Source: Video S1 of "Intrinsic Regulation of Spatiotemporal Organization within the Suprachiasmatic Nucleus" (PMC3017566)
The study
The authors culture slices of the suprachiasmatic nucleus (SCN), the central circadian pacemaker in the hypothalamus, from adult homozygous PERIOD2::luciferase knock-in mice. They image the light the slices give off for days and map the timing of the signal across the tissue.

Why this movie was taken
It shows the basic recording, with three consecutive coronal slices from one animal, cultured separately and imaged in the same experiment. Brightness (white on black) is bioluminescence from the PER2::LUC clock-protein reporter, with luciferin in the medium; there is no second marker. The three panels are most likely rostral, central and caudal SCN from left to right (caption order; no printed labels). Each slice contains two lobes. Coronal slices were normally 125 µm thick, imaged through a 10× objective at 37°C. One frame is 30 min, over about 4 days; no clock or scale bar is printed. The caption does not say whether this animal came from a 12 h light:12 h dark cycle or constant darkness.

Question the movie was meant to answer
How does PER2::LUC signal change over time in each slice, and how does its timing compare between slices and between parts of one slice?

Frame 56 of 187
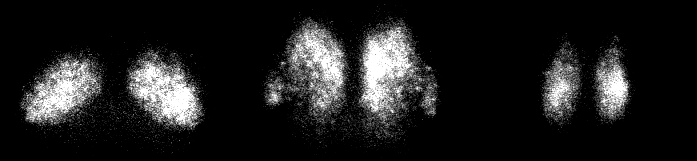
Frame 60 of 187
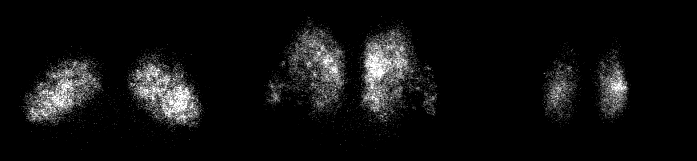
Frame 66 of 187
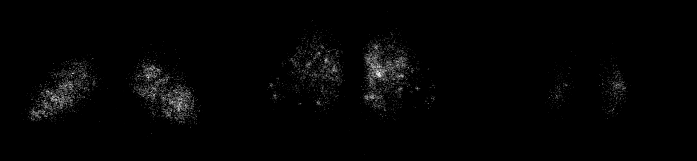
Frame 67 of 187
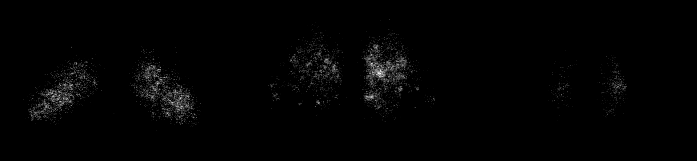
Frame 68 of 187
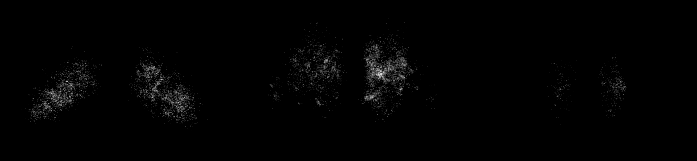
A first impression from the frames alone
PER2 may travel from the edge of each lobe inward, not only from dorsomedial to ventrolateral. Seen: the lit shape differs between falling and rising phases at roughly similar brightness. Rostral lobes shrink to a narrow diagonal axis on the fall (frames 60-70) but refill across a wider outline on the rise (75-82). Central lobes reach further into the dorsal tips and ventral margin at 27-32 and 80-82 than at 16 and 64-66. Caudal dorsal tips thin first and refill early. A fixed reporter pattern with a fixed display cutoff would give the same shape in both directions, so this hysteresis points to real phase differences. Inference: peripheral cells lead axial cells at every level, and the rostral dorsomedial-ventrolateral gradient in the notes may be one component of this pattern. Known: outward spread from a dorsomedial region has been described in rat slices, so an edge-first component would be a different geometry.

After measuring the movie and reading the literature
Clock signal starts dorsally, not all round edge
In three brain-clock slices from one mouse, the lit shape differs between dimming and brightening because the upper tip of all six lobes runs ahead of the lobe centre; the rest of the rim does not lead consistently, and the source paper already maps most of this timing.

The test that would settle an edge-first wave, phase against edge distance in unclipped recordings from several animals, cannot be run: there is one clipped coronal movie of one animal, and the other movie is in another plane. What could be run goes mostly against the idea.

The first reader's observation holds. At matched lobe signal around the second trough, the outer rim is relatively brighter on the rise than on the fall in 6 of 6 lobes, most in the rostral slice (edge/core 0.03 to 0.17-0.20). It is not uniform over time: 3 of 6 lobes show it at the first trough, and although all 6 do at the third, three of them barely change. Simulated lobes sharing a single phase, with clipping and damping, gave almost the same shape both ways, so display clipping is not the cause.

The interpretation holds only in part. After drift correction, the dorsal edge leads the core in 24 of 24 lobe-by-event tests, in peaks and troughs alike, which damping would not produce. The other sectors do not follow: lateral 10 of 24, ventrolateral 8 of 24, ventral 12 of 22, medial 15 of 24. Both caudal lobes have late ventral edges every time, and a plain gradient explains 90% of their timing. The proposed refutation is therefore met for the caudal slice. Central lobes have an early dorsal crest with an otherwise mixed rim.

The rostral slice is the exception. Edge distance adds clearly to the dorsomedial-ventrolateral gradient (0.34 to 0.57 and 0.40 to 0.65). I read this as a late diagonal band with earlier dorsal and ventral flanks, because the ventrolateral end does not lead reliably. The evidence is not all on that side: the simulation delays the rim artificially, and subtracting its bias makes the whole rostral rim lead at the second trough, though not at the first. A rostral-only ring remains possible. Rim fading inflates the later peak-based values.

In the horizontal movie position explains timing and edge distance adds little.

The paper already reports early dorsal and ventral compartments in the rostral slice, and plots them in Figs 1C, 2B and S2. Fig S4B shows the same late rostral band, early central crest and caudal gradient. In constant darkness the ventral central region becomes later, so its timing depends on lighting. Dorsal or dorsomedial starts are also described elsewhere.

Seen: timing offsets by region. Untested: what sets them, and whether anything travels. New only in a minor sense: the rise-fall comparison and the rostral edge-distance term.

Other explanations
1) Edge-to-centre timing at every level (first reader): about 5%; restricted to rostral slices, about 25%. For: median edge earlier than core at trough 2 in 6/6 lobes (0.2-1.0 h), rostral distance term, null-corrected rostral rim. Against: caudal ventrolateral edge late in 8/8 lobe-by-event tests and caudal ventral edge late in 8/8; first-trough whole-edge lead negative in 3/6 and near null in central.
2) Display clipping alone: under 3%; the null pushes the opposite way, although its gain and offset were assumed, not known.
3) Damping or drift as main cause: about 5%. Rims fade relative to the axis (rostral core-edge 1.5-2.1 h at peak 3 against 0.8-0.95 h at trough 2), so sizes are inflated, but the dorsal sign survives in peak and trough after registration. Non-rigid tissue flattening was not tested.
4) Scattered light: should pull edge phase toward the core, so hides rather than creates a lead (inference, not measured).

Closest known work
Nearest: PMC3017566 (opened; source): same reporter, planes and regional maps; left over are the rise/fall comparison and the edge-distance test. PMC3162606 (passages opened): rat Per2-luc wave from innermost dorsomedial to ventrolateral SCN; same dorsal lead, no edge-first claim in the passages read. PMC4759822 (passages opened): early postnatal mouse, dorsal-to-ventral wave; pinwheels and phase bubbles also arise. PMC8431825 (passages opened): coronal waves generally start in the AVP-rich dorsal/dorsomedial region; patterns differ between slices; AVP neurons lie along much of the outer border. PMC4159586 (passages opened): sequential PER2::LUC clusters, cites a dorsomedial 'lip' as initiator. PMC11918361 (passages opened): slicing plane alters phase waves in a model. PMC9578605 (abstract opening only, from search): short-period caudal medial and long-period rostro-lateral regions in rat.

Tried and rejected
Clipping alone. Drift and damping as main cause. Edge distance as a general predictor: fails in caudal lobes, weak in central (R2 gain 0.04-0.22 over a plane). Video S2. The earlier trend-cancelled map lost late rostral core pixels to its threshold and is not relied on. Searches for an edge-leading SCN gave no match by title or opening; this is not proof of absence. Not possible here: unclipped raw data, a second coronal animal, single-cell phases.

